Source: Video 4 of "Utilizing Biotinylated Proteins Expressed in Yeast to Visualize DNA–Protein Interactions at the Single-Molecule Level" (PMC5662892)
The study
The authors purify biotinylated proteins from budding yeast, label them with streptavidin-coated quantum dots (Qdot705), and image them with DNA in flow cells by total internal reflection fluorescence microscopy. There are no cells in the field.

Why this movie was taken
It tests the DNA preference of RPA, a single-strand binding protein. Biotinylated native lambda DNA (double-stranded) was the substrate on a coverslip coated with partially biotinylated PEG. RPA-Qdot705 (0.1 nM) was pumped in and incubated for 5 min. Red is taken to be Qdot705 emission (405 nm laser); no separate DNA colour is evident in the frames supplied. Single panel, 50 frames. General imaging settings were 100 ms exposure, 100 ms interval and 100 µl/min flow; no clock is printed. Scale bar 10 µm.

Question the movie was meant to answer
How are the Qdot signals distributed and how do they behave over time when labelled RPA is supplied with double-stranded DNA?

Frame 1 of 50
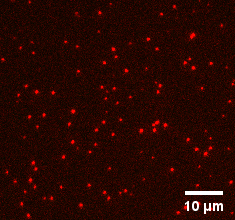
RPA is the eukaryotic single-strand DNA binding protein, a heterotrimer (Rfa1, Rfa2 and Rfa3 in yeast) that grips exposed bases through several OB-fold domains. In cells it coats the single strands opened during replication and repair, protecting them and recruiting partner proteins. Other work shows that it binds single strands very tightly but paired duplex only weakly, because the bases it contacts are buried. Here biotinylated RPA carries a streptavidin quantum dot, and native lambda DNA, about 16 µm long if fully stretched, is tethered to a PEG-coated coverslip. The experiment asks whether RPA will decorate duplex or leave it largely bare.

At this point roughly a hundred RPA-Qdot particles sit near enough to the surface to be excited, scattered singly or in small groups over about 60 µm. They form no continuous tracks or common alignment of the kind a densely coated, flow-stretched duplex would give. That fits sparse association, but the DNA is not visible, so a particle could be RPA on coiled or extended DNA, on a short single-stranded end or nick-derived gap, or stuck to the coverslip through free biotin or PEG defects. Brighter particles may hold several dots, and dim ones may be blinking. One frame cannot separate stable binding from brief contact.

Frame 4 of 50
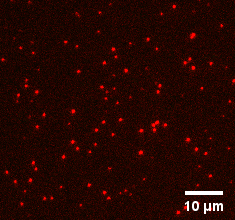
Most RPA-Qdot particles are held in place over this interval, probably well under a second if the general imaging settings apply. The tight group of four near the middle and most isolated particles keep their positions, with no visible sliding or shared drift downstream. Whatever holds them allows little motion. That could be the coverslip, a point close to a DNA tether, or DNA pinned or pulled taut, whereas RPA far out on a slack, singly tethered lambda molecule would probably wander.

What changes is emission. One particle below and right of that group shines, vanishes, returns at the same spot and vanishes again, and another above the group fades and recovers. Quantum-dot blinking explains this better than RPA leaving and a new complex landing on the same spot within a few frames at 0.1 nM. A particle below the group brightens from a faint signal already present, so it need not be a new arrival. Particles that go dark and stay dark remain ambiguous between a long dark state and dissociation.

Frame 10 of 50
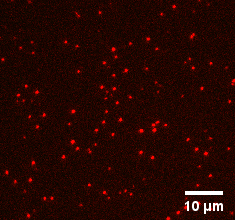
The RPA-Qdot population dips and partly recovers: about 100 particles are lit at frame 4, 91 at frame 6 and 99 at frame 10. The early loss is probably dots settling into their blinking rhythm after illumination begins, rather than RPA leaving. Those that can be followed stay in place, so neither progressive coating of the duplex nor sliding along it is evident.

Much of the turnover is again emission at fixed sites. The outermost member of the central group almost disappears for one frame and returns dimmer in the same place, and the upper right member of the trio above it fades, recovers and fades again, as blinking dots would.

A particle below the central group that looks newly arrived at frame 8 was lit in the opening frames and faded around frame 4, so its dot probably switched back on. Near the lower left edge, one particle lights at frame 5 and another, 3.7 µm away, vanishes at frame 6, but both were lit together in frames 1-3, ruling out a single complex moving between the sites. Another, below and right of the group, is bright for only frames 8-9; this is the same site that flashed at frames 1 and 3, so a retained blinking dot is likelier than a brief RPA contact. None of this distinguishes DNA binding from coverslip adsorption.

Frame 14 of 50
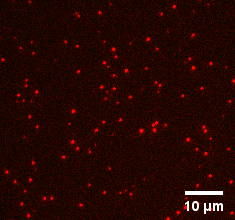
The RPA-Qdots remain anchored, with about the same number visible, and neighbours only 1-2 µm apart now change brightness independently. In a trio above the central group, the middle and lower members brighten while the upper one is nearly dark; then the upper one returns as the lower one fades. Within the central group, one member dims for a single frame and recovers as another brightens before dimming. Independent dot blinking explains this better than a shared DNA tether moving in and out of the evanescent field, which should tend to dim its passengers together.

Two particles below the central group go dark one after the other, and neither is visible by frame 14; dissociation is possible, but so is a longer dark state. Toward the right, one member of a new pair had a faint earlier signal. Its partner appears at frame 11 with no clear precursor and persists, so it could be a fresh RPA landing or a dot switching back on. Neither slides.

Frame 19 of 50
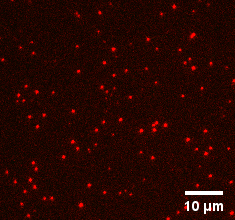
The RPA-Qdots still neither accumulate nor clear, but longer dark states now account for more of their turnover. Near the left edge, one particle disappears for two frames, then returns at the same spot; another, higher up, dims at frame 15, returns for two frames and is lost again by frame 19. Below the central group, two particles reappear, one at frame 15 and the other faintly at frame 16 before brightening at frame 19. These are the two sites that went dark earlier, so dissociation becomes less likely there and RPA probably stayed put. Near the lower left, a particle that emerges faintly at frame 15 and persists sits where one was lit at frame 1, so it too may be a retained dot leaving a dark state of 13 frames.

The best candidate landing is in the upper right, where a complex lights at frame 17 on a site that had been essentially blank and holds. A departure is possible toward the right, where one member of a close pair is nearly dark by frame 18 while its neighbour stays. Binding, unbinding or blinking could explain either. No coating or sliding along duplex is evident, and immobility alone cannot distinguish DNA from coverslip attachment.

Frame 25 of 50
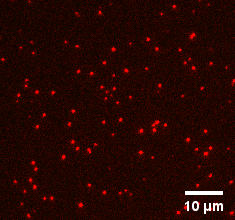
The RPA-Qdots remain sparse and fixed through the middle of the movie, with dimming and losses roughly offset by brightening and returns. The clearest case is the trio above the tight central group: the upper left member fades as the other two, 1-2.5 µm away, come back on in frames 20 and 21. By frame 25 one of these dominates, which could pass for RPA hopping along duplex, but all three are members seen lit earlier and they emit together in frames 21-24. They are therefore separate complexes, not one sliding protein.

Left of the central group, one dot goes dark for two frames and relights in place; farther left, another drops out for a single frame and returns, again consistent with blinking.

One change could be real arrival: a particle in the upper left-centre region appears at frame 24 on a site blank until then, and persists at frame 25. A landing would fit, as would a dot leaving a very long dark state. The loss near the lower left edge from frame 22 is weaker evidence for departure, because the same complex went dark at frames 15-16 and came back. Neither change would establish that the partner was duplex DNA.

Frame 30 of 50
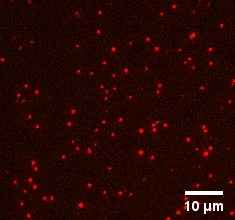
RPA-Qdots continue to switch at fixed positions without building up on the duplex. Left of the lower centre, one complex drops to about a third of its brightness for frame 29 alone and recovers in place at frame 30. Near the left edge, the upper member of a close pair is faint or missing in frames 27-28, returns at 29 and is lost again, while its neighbour stays lit. Blinking of retained dots explains both.

Farther below that pair, a complex recovers from frame 25 and is bright by 27, and its neighbour, about 4 µm away, disappears at frame 30. The two shine together in frames 27-29, as they did at the start, so this is not one RPA travelling along DNA.

The signals that look like landings are nearly all returns. One near the top centre brightens at frame 26 but had been dimly lit through most of the earlier movie, and one left of centre at frame 29 is a complex that was bright until frame 23. Near the upper right edge, a complex lit in frames 1-5 and then dark for 22 frames relights at frame 28 in place, the longest gap so far. Another in the upper right turns bright at frame 26 from a site that had shown only a faint glow. Dots leaving long dark states therefore account for this interval better than fresh binding, and sparse turnover still fits weak duplex preference without proving it.

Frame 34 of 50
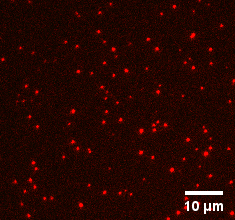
The RPA-Qdots are still exchanging bright and dark states at fixed positions, and the duplex is not becoming coated. Below and right of the central group, a nearly dark complex flares at frame 31, dims over frames 32-33 and flares again at 34, at the same site that blinked early in the movie. Left of the group, another fades by frame 32, recovers at 33 and almost vanishes at 34. Such rapid reversals at one spot favour dot blinking over repeated RPA exchange.

Slower changes also look like blinking. Farther left of the group, complexes that brighten from frame 31 had been lit earlier in the movie, and one below them, missing from frame 33, had already been dark at frames 24-28 and returned. The best candidate landing is below and right of the group, where a complex appears at frame 33 on a site blank until then and holds at 34.

Near the upper left, one particle disappears at frame 33 as another appears 2.7 µm away. This could pass for a jump, but the two sites shone side by side through frames 1-29, so they are separate complexes, one going dark as the other relights.

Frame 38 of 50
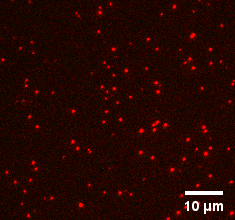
The RPA-Qdots thin out locally but still neither move nor build up on the duplex. In the upper left-centre, three complexes spread over about 8 µm are dim or weakening by frame 37 and gone by 38. That span would fit on one lambda molecule, so shared release of a tether is conceivable. However, all three have been dark before at different times, one of them alone at frame 35, and none shifts before disappearing, so independent dark states are likelier.

To their lower left, a complex relights at frame 35, goes dark at 37 and returns dimly in place at 38, at a site bright at frame 1; an abrupt loss here need not mean RPA has left.

Other sites gain signal. The upper left member of the trio above the central group, dark for a few frames, relights at frame 35 brighter than before and persists, and one near the left edge that is lit again at 38 had switched on and off repeatedly. Two signals are better candidate landings, because their sites had been blank: one near the top and one toward the right edge, both lit at frame 37 and held at 38. None reveals a DNA track.

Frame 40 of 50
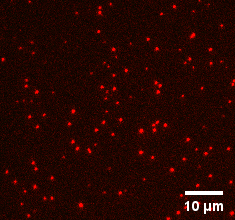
The RPA-Qdots regain signals in the left-centre and lose them elsewhere, so the duplex still shows no progressive coating. Two complexes left of the central group relight at frame 39 and a third at 40. All three were lit for long spells earlier, so they are relit dots rather than landings. The one candidate landing is nearer the lower left, where a complex with no more than a faint glow before is lit at frames 39-40.

The most informative loss is right of the central group, where both members of a close pair about 1 µm apart are nearly or fully dark at frame 39. Release or movement of a shared tether could do that, but the upper member is faintly back in place at 40, favouring a dark state for at least that one.

Near the lower left, one particle fades out at frame 39 as another lights 1.9 µm away. A jump is ruled out, because the two sites shone together from frame 15 to 37; the second complex was merely dark at frame 38.

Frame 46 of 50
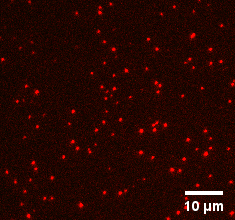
The RPA-Qdots remain sparse and fixed, and this interval strengthens the case for retained complexes with blinking dots. Both members of the close pair right of the central group, lost at frame 39, are lit in place by frame 41. The upper one then dims alone at 42, recovers, and is nearly dark at 46, which argues against the release or shared movement of a tether. Below the group, another complex drops to about half its brightness at 42 and recovers at 43. In the upper left-centre, two of the three complexes lost at frame 38 flicker on again in place at different times, so that loss was not a shared departure.

About 2 µm beside a bright, established complex below and right of the group, a signal appears at frame 43 and persists. It could pass for a landing, but the same site had flashed briefly at frames 21 and 33, so a mostly dark dot settling into a bright spell is at least as likely.

Near the lower left, the two sites that seemed to swap at frame 39 swap back at 46. Both are lit at frame 44, the first one weakly, so they are two blinking complexes and not one RPA hopping between fixed points. Neither a DNA track nor progressive duplex coating emerges.

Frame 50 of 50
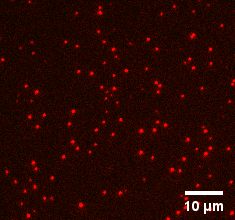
The RPA-Qdots finish the movie much as they began, sparse and fixed, with about 109 lit against 106 at frame 1 and no coating of the duplex. Near the lower left, the bright site of the alternating pair changes again at frame 47, and at frame 50 the two shine together, about 2 µm apart, as they did for much of the movie. They are two blinking complexes, not one RPA hopping.

In the upper left-centre, two complexes light at frame 47 and a third at 48. These are the same three positions that went dark by frame 38. The first two had already flickered on between, while the third had been dark for ten frames, so they are retained dots relighting on their own schedules, and tether release is no longer needed. In the trio above the central group, the upper left member dims at frame 49 and recovers at 50, while one central-group member disappears only at 50.

This sparse distribution fits weak RPA affinity for duplex, but without visible DNA or a single-stranded comparison here, it cannot prove preference or separate DNA binding from surface adsorption.

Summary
RPA coats exposed single strands, gripping bases that are buried in duplex DNA. Here quantum-dot-labelled RPA meets lambda duplex, already incubated for 5 min, and the movie samples what remains near the coverslip. No clock is shown; general settings suggest about 5-10 s in total.

RPA-Qdots are sparse and unaligned throughout. About 106 are lit at frame 1, 91 at frame 6 and 109 at frame 50. Every detected particle falls on one of roughly 140 fixed sites, and isolated bright ones stay put to within a few tens of nanometres, so none slides. Most sites nevertheless switch on and off, while over a quarter stay lit in every frame. Rapid reversals are evident by frame 4, and neighbours fluctuate independently by frame 14. Longer dark spells follow: a complex near the upper right edge is dark in frames 6-27 and returns in place at 28, a close pair right of the central group is lost at 39 and lit again by 41, and three upper left-centre signals gone by 38 relight separately, all being lit by 48. Apparent jumps between neighbouring sites are excluded because both sites are lit together in other frames. Retained dots that blink explain most of this. A slight net gain remains: about eight sites blank over the first ten frames light later and are still seen in the last ten, while about three comparably bright ones do the reverse. Slow landing or very long dark states could cause it.

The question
Partly answered. Labelled RPA appears as scattered, immobile points rather than tracks along duplex; frames 1, 14, 30, 38 and 50 show this consistently. Over time the sites blink, with gains and losses nearly balanced and no sliding or progressive coating. The best evidence for blinking comes from same-site returns at frames 3, 28, 41 and 47-48.

The distribution fits weak affinity for duplex, but the movie alone cannot establish RPA's preference, because the DNA is unseen and no single-stranded comparison is present. The companion Movie 5 shows stretched DNA alongside similar fixed particles; about 10-12% of them lie on the DNA, no more than the 12-17% expected by chance. If the two movies share conditions, most particles here are probably held by the coverslip rather than by duplex. On single strands, by contrast, RPA stays bound for hours when no free protein competes (PMC3912175). Binding lifetimes cannot be separated from blinking here.

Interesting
1. The same positions are lit again after long absences. The upper-right-edge complex is lit in frames 1-5, dark for 22 frames, then lit to the end; one below and right of the central group goes quiet for 18 frames and returns brighter. A retained RPA with a dark dot is likeliest (moderate confidence); rebinding at a nick or single-stranded end is possible. Test with a non-blinking dye, stained DNA and nick-repaired lambda.

2. RPA-Qdots sit in close groups, including the central four, but across the field close pairs and groups are no commoner than random scatter would give. Chance is therefore the simplest explanation (moderate confidence), and several RPAs on one coiled DNA need not be invoked, though one group could still be special. Test by DNA staining and a DNA-free surface.

3. A large upper-right signal is elongated, falls to less than half its frame-1 brightness at frame 14 and recovers by 18. It may contain several dots, through RPA assembly, multivalent streptavidin linking or chance neighbours (moderate confidence for multiple dots, low for cause). Test by stepwise intensity analysis, two-colour labelling and varied RPA:Qdot ratios, with streptavidin-Qdots alone as a control.

